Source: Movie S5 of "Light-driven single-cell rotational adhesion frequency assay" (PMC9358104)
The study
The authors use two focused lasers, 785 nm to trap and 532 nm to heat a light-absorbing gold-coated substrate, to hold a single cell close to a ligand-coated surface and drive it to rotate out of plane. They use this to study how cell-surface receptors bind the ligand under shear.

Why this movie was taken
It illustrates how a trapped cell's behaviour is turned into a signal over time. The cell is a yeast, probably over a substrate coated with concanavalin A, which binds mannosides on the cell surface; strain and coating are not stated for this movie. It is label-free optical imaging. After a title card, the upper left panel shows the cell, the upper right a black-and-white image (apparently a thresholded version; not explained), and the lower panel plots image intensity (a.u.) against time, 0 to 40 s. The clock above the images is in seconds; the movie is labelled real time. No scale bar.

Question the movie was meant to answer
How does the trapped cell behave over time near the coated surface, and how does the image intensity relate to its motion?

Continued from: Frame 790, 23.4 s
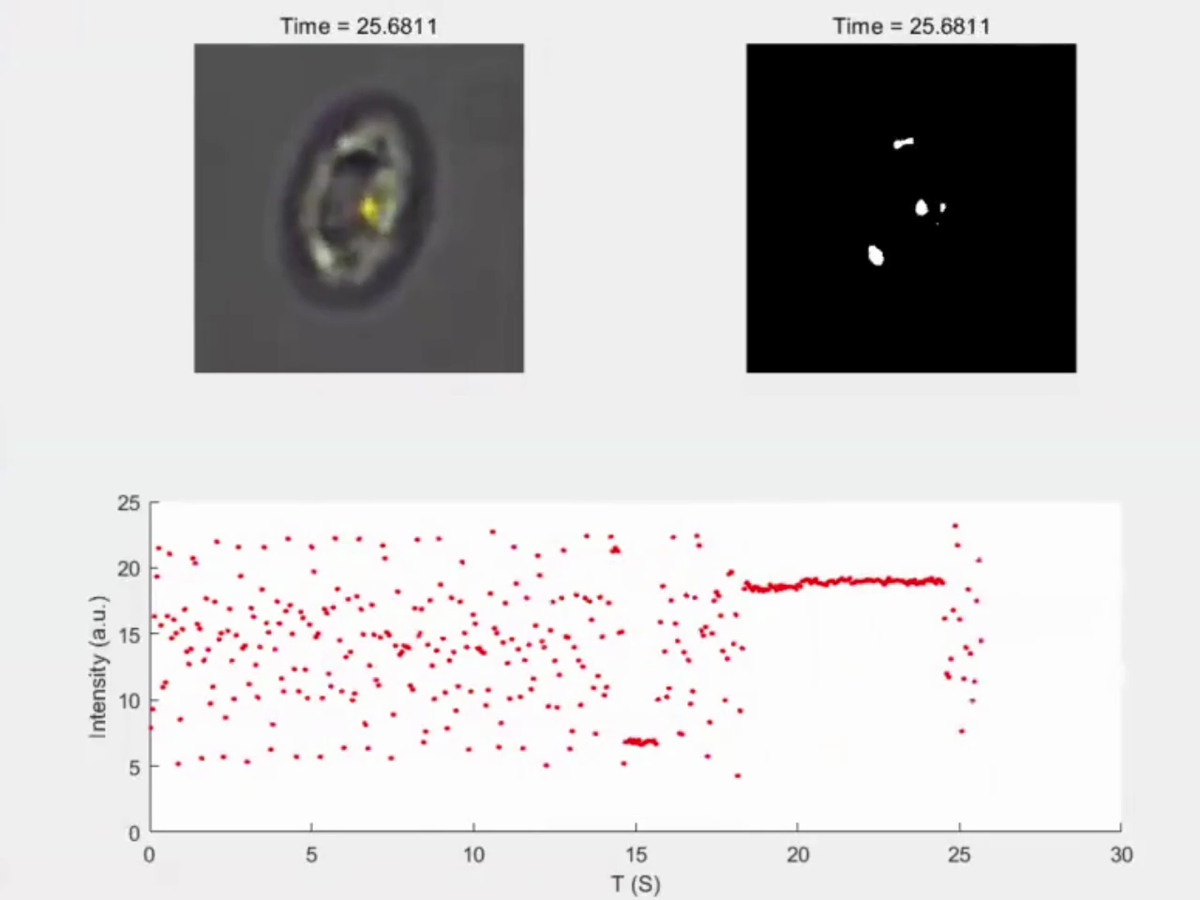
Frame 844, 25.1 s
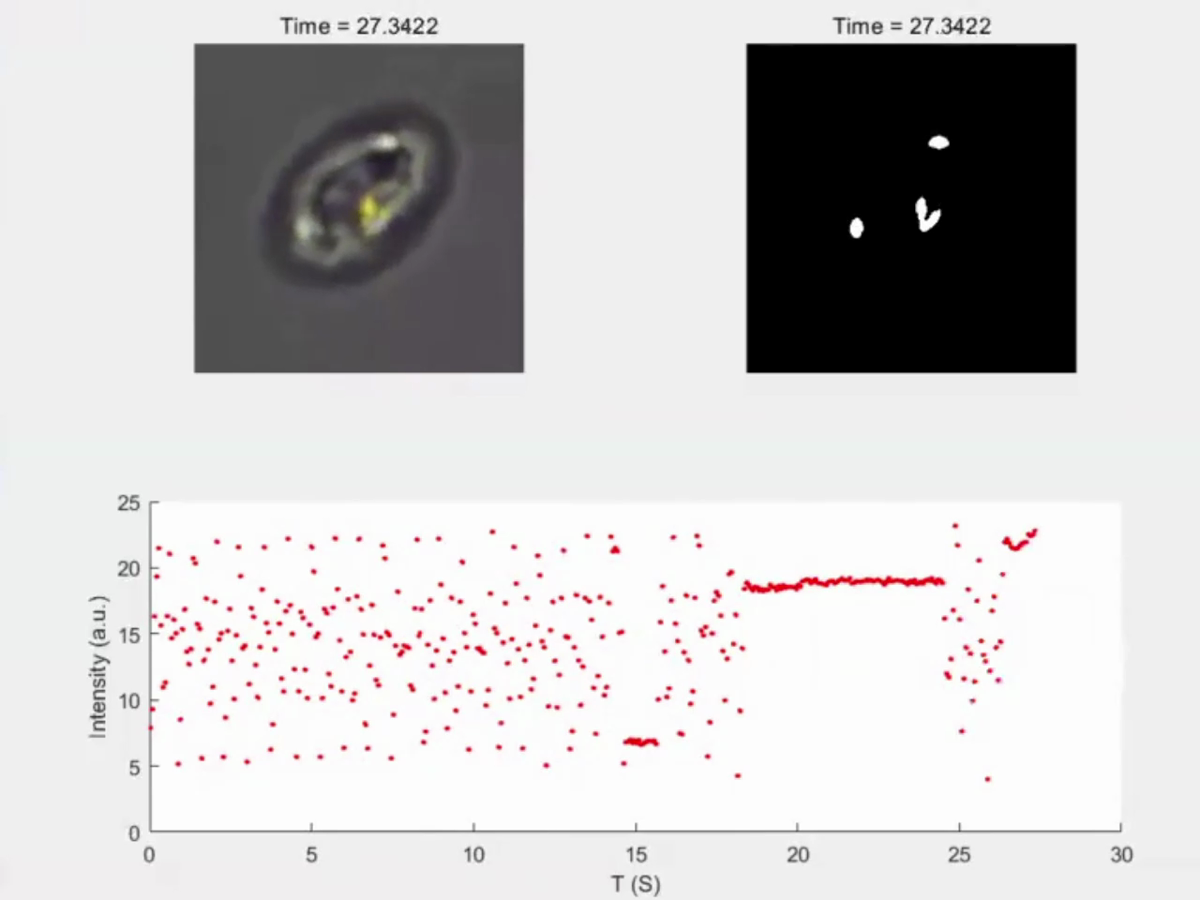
The yeast completes about one more roll, then its roll arrests again. Intensity dips to about 4 near 25.9 s on its clock, climbs, and from about 26.4 s stays near 22, with the same bright patches in view. This hold has lasted 0.9 s without release, and comes roughly one cycle after a very similar pattern passed by at 25.6-25.7 s. The same wall region was therefore probably presented twice but caught once, as chance mannose-lectin bonding predicts.

The arrested cell swivels by about 30° in 0.8 s around the central spot, faster at the end, with its end patches a constant distance apart. Such quick, one-way turning exceeds likely thermal motion, so a torque probably still acts on a compact contact or trap pivot. This weakens the earlier idea that tethering necessarily slows in-plane turning. Intensity drifts from 21.5 to 22.7 as a patch merges with the central spot, so swivelling, or slight roll creep, can leak into the signal.

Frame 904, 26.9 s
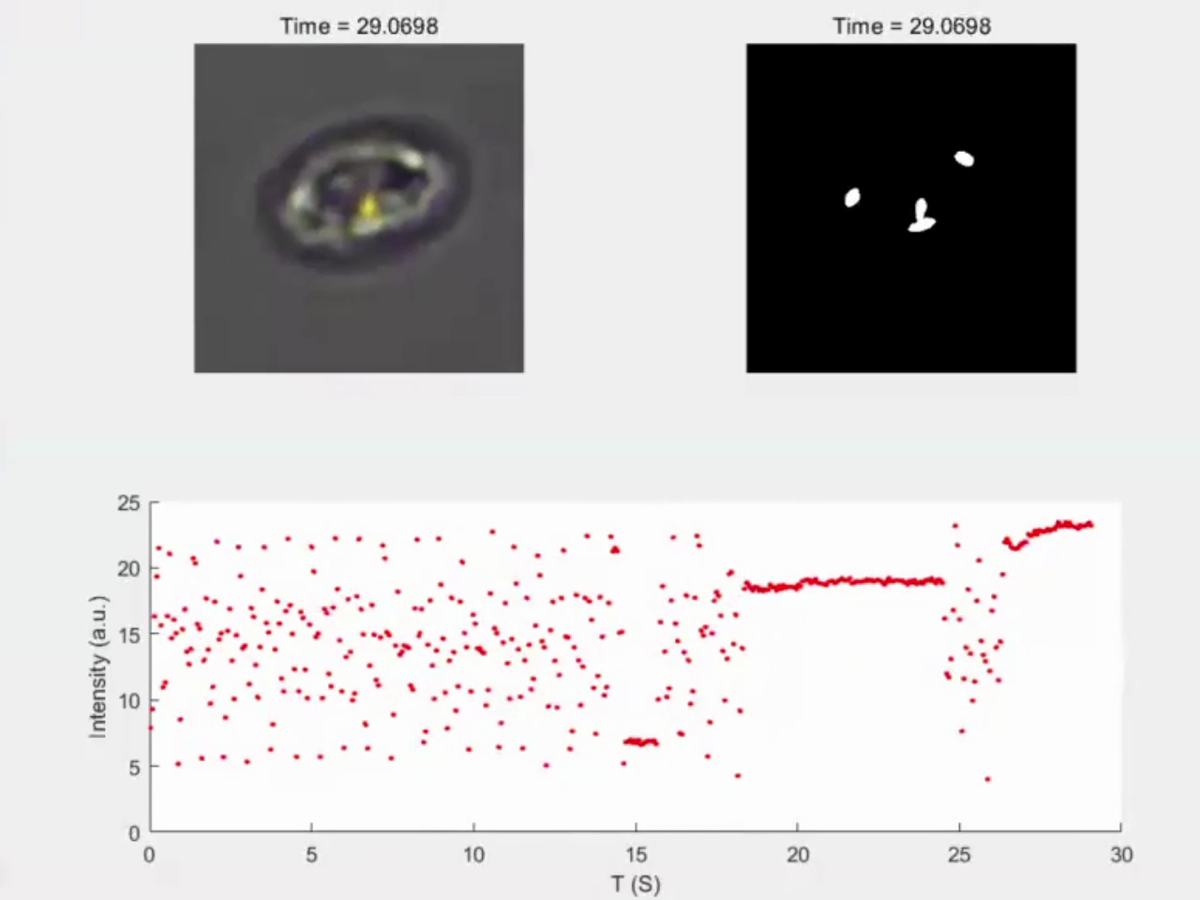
The yeast's roll stays arrested while its in-plane swivel runs on and then stops. The hold that began near 26.4 s on its clock has lasted about 2.7 s without release. The long axis turns one way by a further 27° or so up to about 28.2 s, at roughly 30° per second, then wobbles by only a few degrees. The bright patches keep their mutual distances and circle the central spot closely, so the earlier suggestion of slight roll creep is not supported.

A one-way turn that ends fits a torque reaching balance: the cell may have aligned with the optical or flow field, or twisted its mannose-lectin tether until it resisted. More bonds forming beneath it could also have added resistance. The previous long hold likewise swivelled fast at first and then slowed, but it pivoted again just before release, so settling need not mean that the tether is secure.

Intensity rises from 22.7 to about 23.3, levelling as the swivel ends, so that drift probably came from in-plane turning.

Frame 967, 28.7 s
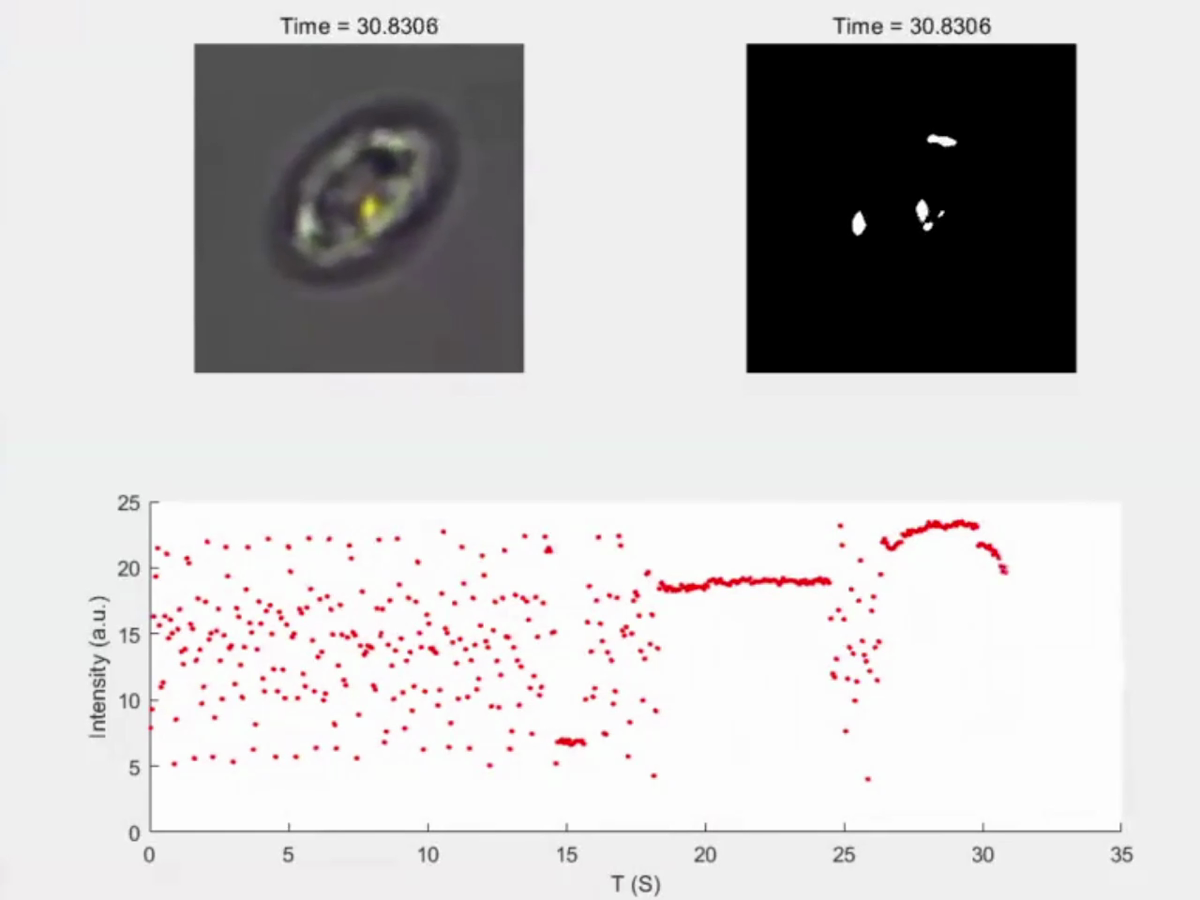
The yeast's long hold partly gives way without breaking. Roll stays arrested, with the long axis quiet, until about 29.7 s on the clock. By 29.9 s intensity has stepped from about 23.3 to 21.7 while the axis has barely turned: one end patch lengthens and a patch below the central spot thins, yet the opposite end patch hardly changes. This local change fits a small slip in roll better than general dimming. Some mannose-lectin bonds may have broken while others kept the wall from rolling, although a small tilt or change of height could look similar.

The cell then swivels by about 26° in the image plane, turning faster towards the end, as if a torque had been released. Its end patches stay equally far apart, but the lower patch fragments and intensity falls to about 20, so slow roll creep may accompany the swivel. The earlier settling was therefore temporary, and drift during a hold cannot be assigned to in-plane turning alone.

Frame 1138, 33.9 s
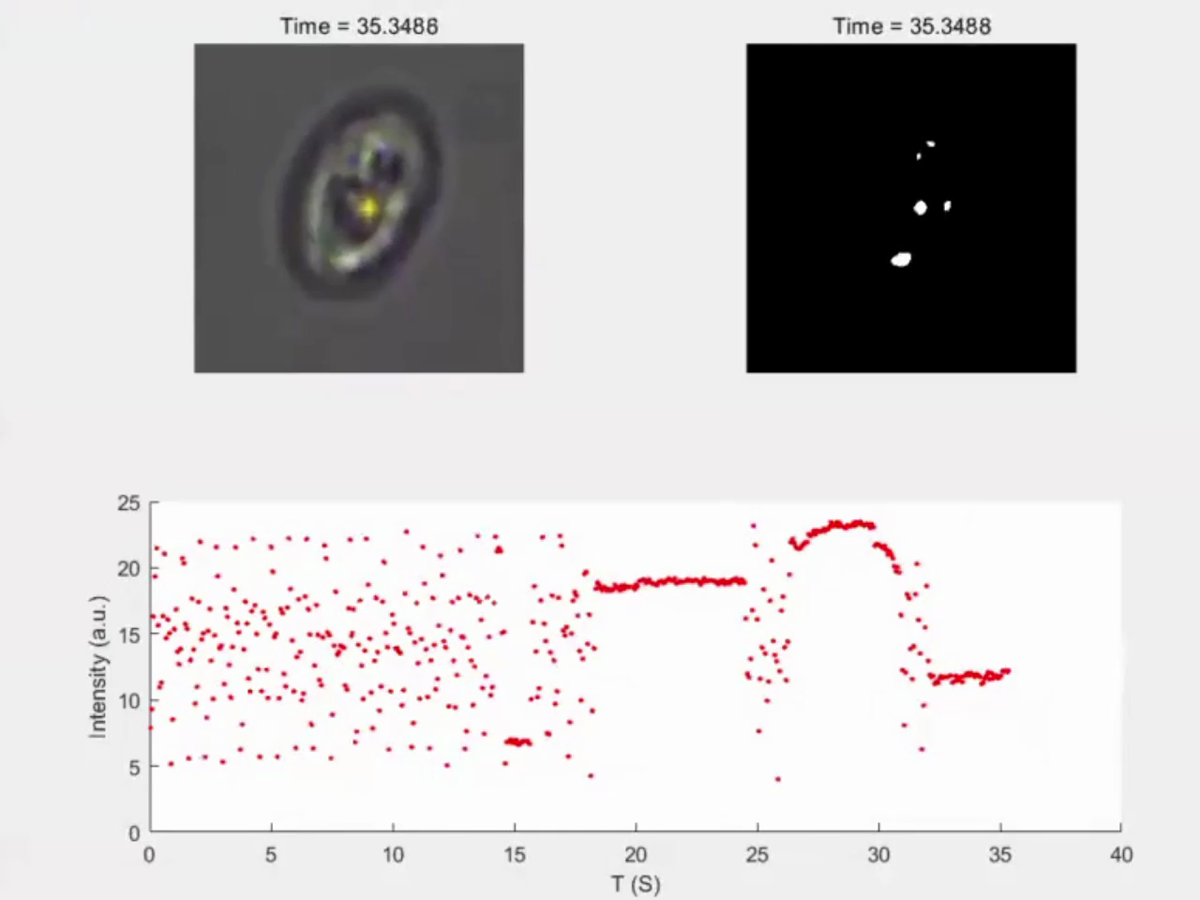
The yeast's partly slipped hold now fails completely, and after about 1.2 s of rolling the cell is caught again at a new orientation. The hold ended near 30.9 s on its clock, after about 4.5 s, when the creeping fall in intensity became a plunge to about 8. That stepwise end suggests mannose-lectin bonds failing progressively. By 31.6 s a pattern resembling the previous hold returns, one normal 0.73 s cycle later, and passes without sticking, again favouring chance bonding over weakened drive.

From about 32.1 s the same internal patches persist and intensity stays near 11.5-12, so the level reports which orientation was caught, not bond strength. The long axis had turned by roughly 25°, but now wobbles by only a few degrees, so the earlier idea that holds usually begin with fast swivelling is not upheld. This contact may resist pivoting better.

Since 18.4 s the roll has been arrested about four-fifths of the time, far more than before; the cell may sit closer to the lectin.

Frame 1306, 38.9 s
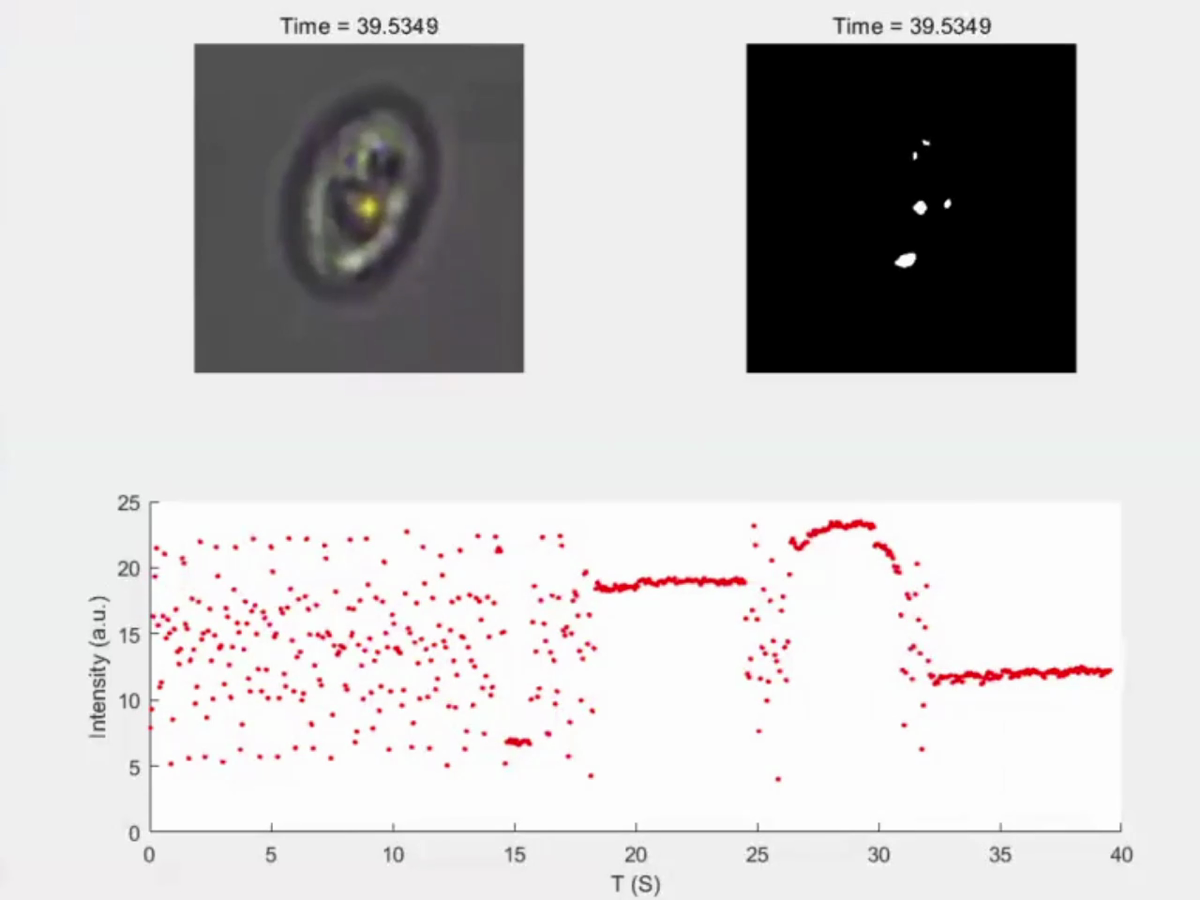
The yeast stays caught in its longest hold, still unbroken when the record nears its end at 39.5 s. Since about 32.1 s its roll has been arrested for some 7.4 s, about ten normal cycles, with the same internal patches in view and intensity creeping only from about 11.7 to 12.2. The patches turn together by only about 7° around the central spot in 4.2 s, nearly all of it in one small step near 36 s. That is no more than thermal motion could produce, and supports a contact that resists pivoting better than in the earlier swivels, perhaps through more, or more widely spread, mannose-lectin bonds. After the step the long axis wobbles less and the trace scatters less, possibly because the cell settled into a tighter tether, though a weaker drive could look similar.

The last three holds lasted about 6, 4.5 and at least 7.4 s, against under 1 s earlier: adhesion became more persistent, but not steadily stronger. Fluctuating intensity thus marks rolling and a plateau marks arrest, while the plateau's level mainly records which orientation was caught.

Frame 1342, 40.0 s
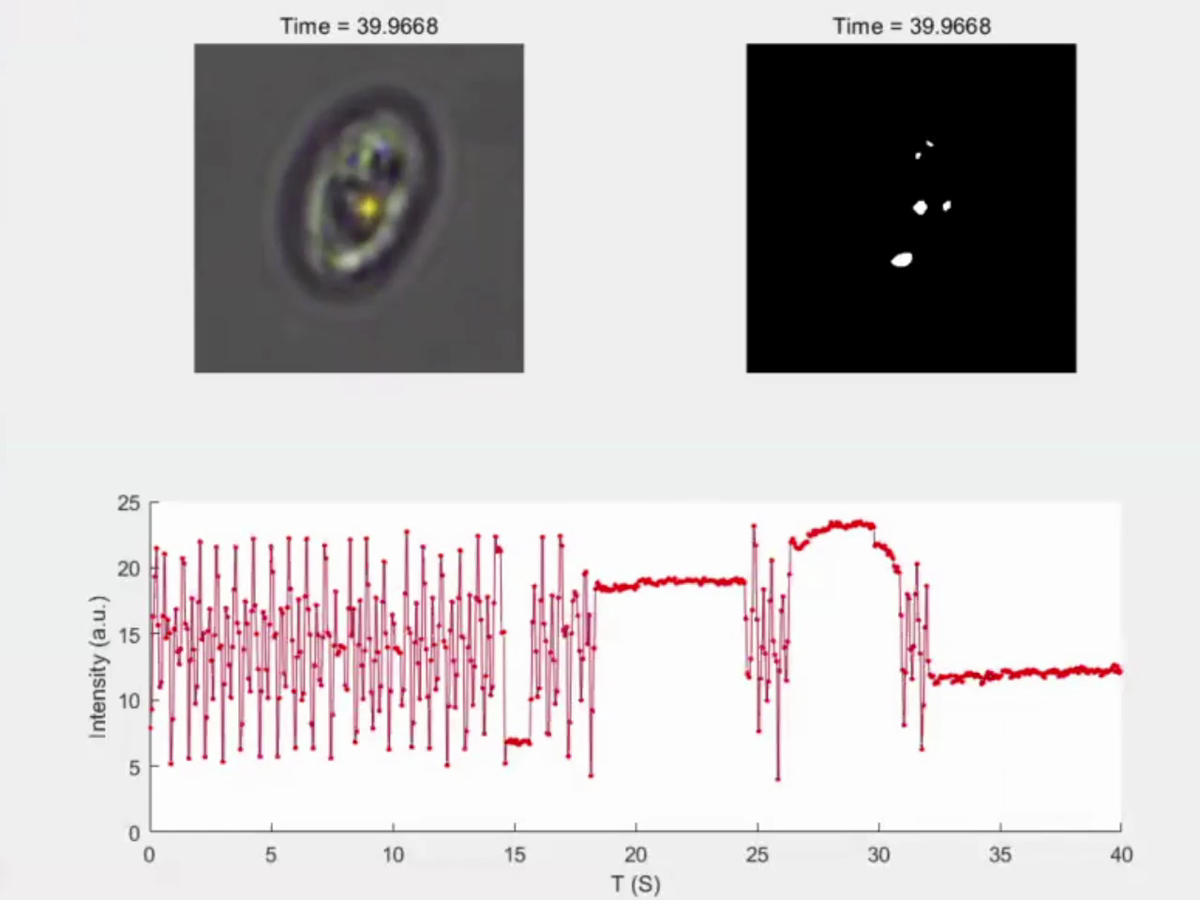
The yeast is still caught when the record ends, so its last hold, begun near 32.1 s on the clock, lasted at least 7.9 s. Its internal patches and an intensity near 12 barely change up to 39.97 s, where the clock and image freeze; the stillness after that is not evidence of adhesion. No release follows to retest the drive, so this arrest is less securely due to mannose-lectin bonds than those that ended with rolling at its usual pace.

Joining the plotted points shows the whole history. The early rolling forms regular tall peaks about 0.73 s apart, delayed by roughly 0.2-0.3 s near 8 and 10 s, as the brief pauses noted earlier would predict. After 18.4 s the roll was arrested for about 85% of the time, against under a tenth before. Bonding therefore probably became more persistent, perhaps as the wall sat closer to the lectin, but one cell cannot separate that from chance or a changing drive.

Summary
A single yeast cell, lacking an obvious bud, is trapped by light and driven to roll over a probably concanavalin A-coated surface; in the authors' account, 532 nm heating makes a thermo-osmotic flow that turns the cell (PMC10189788). Wall mannans and lectin would form weak, reversible bonds, so several must hold together to resist the drive. By the movie's clock, the cell made one turn about its long axis every 0.73 s until about 14.3 s, with brief pauses at 7.7-8.0 and 10.1-10.3 s. It was held from 14.7 to 15.6 s, broke free, and rolled less regularly. Longer arrests followed at 18.4-24.5 s, 26.4-30.9 s and from 32.1 s to the end at 39.97 s, separated by only 1-2 s of rolling. The first two long arrests were not motionless: the cell swivelled in the image plane, and the first pivoted by about 24° just before release. The second slipped near 29.8 s before failing; the last largely resisted swivelling and was never released. Arrest took up under a tenth of the time before 18.4 s and about 85% afterwards, so adhesion probably became more persistent, though a changing drive is not excluded.

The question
The movie answers the question partly. It clearly shows a cell alternating between rolling and arrest, and links these to intensity. Intensity follows the bright area that passes the threshold: rolling rearranges the cell's internal patches and gives oscillations between about 4 and 23, while arrest keeps the same patches in view and gives a plateau. The 14.5 s frame shows rolling and the first clear hold, 25.1 s shows a new hold after rolling, and 40.0 s shows the whole trace. Plateau levels (about 7, 19, 22-23 and 12) mainly record which orientation was caught, not bond strength, and the signal largely misses swivelling. That lectin bonds caused the arrests is inferred: this movie has no uncoated control, bond readout or laser-power record. A cell in the study's continuous-rotation movie rolls for about 40 s without arrest, so the drive need not stall, but its coating is not stated.

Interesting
First, arrest became much more prevalent after 18.4 s. The wall may have moved closer to the lectin, or its contact may have gained bonds. The long holds exceed the roughly 0.15 and 0.6 s lifetimes implied by the off-rates the authors report for chitin adhesion in urinary yeast (PMC10189788), a different ligand pair, so many bonds are plausible. The change is clear in this cell; its cause is uncertain. Many cells, with height tracking, constant laser power, and uncoated or mannoside-blocked surfaces, would test it.

Second, the cell swivelled while its roll was arrested, by tens of degrees in the first two long holds but only about 7° late in the last. A compact contact may act as a pivot and a broader one may resist twisting. The study's directly adhering cell turns only a few degrees in 3 s, like the last hold; its continuously rotating cell swings widely, so swivelling needs no tether. The motion is well supported; contact geometry is a guess, since the trap could also be the pivot. Interference imaging of the contact, with lectin density varied, could distinguish them.

Third, the arrests were neither at one orientation nor evenly spread. Both brief pauses and the holds at 18.4 and 32.1 s fell within about a quarter-turn of roll, suggesting a stickier stretch of wall or a shape effect; the holds at 14.7 and 26.4 s lay outside it, and every held orientation also passed without sticking. In the study's movie of orientation-specific adhesion, repeated catches show nearly the same face of a cell. Patchiness and chance probably both act, but six arrests cannot separate them. Mapping labelled lectin and bud scars against many arrests would reveal any preferred patches.

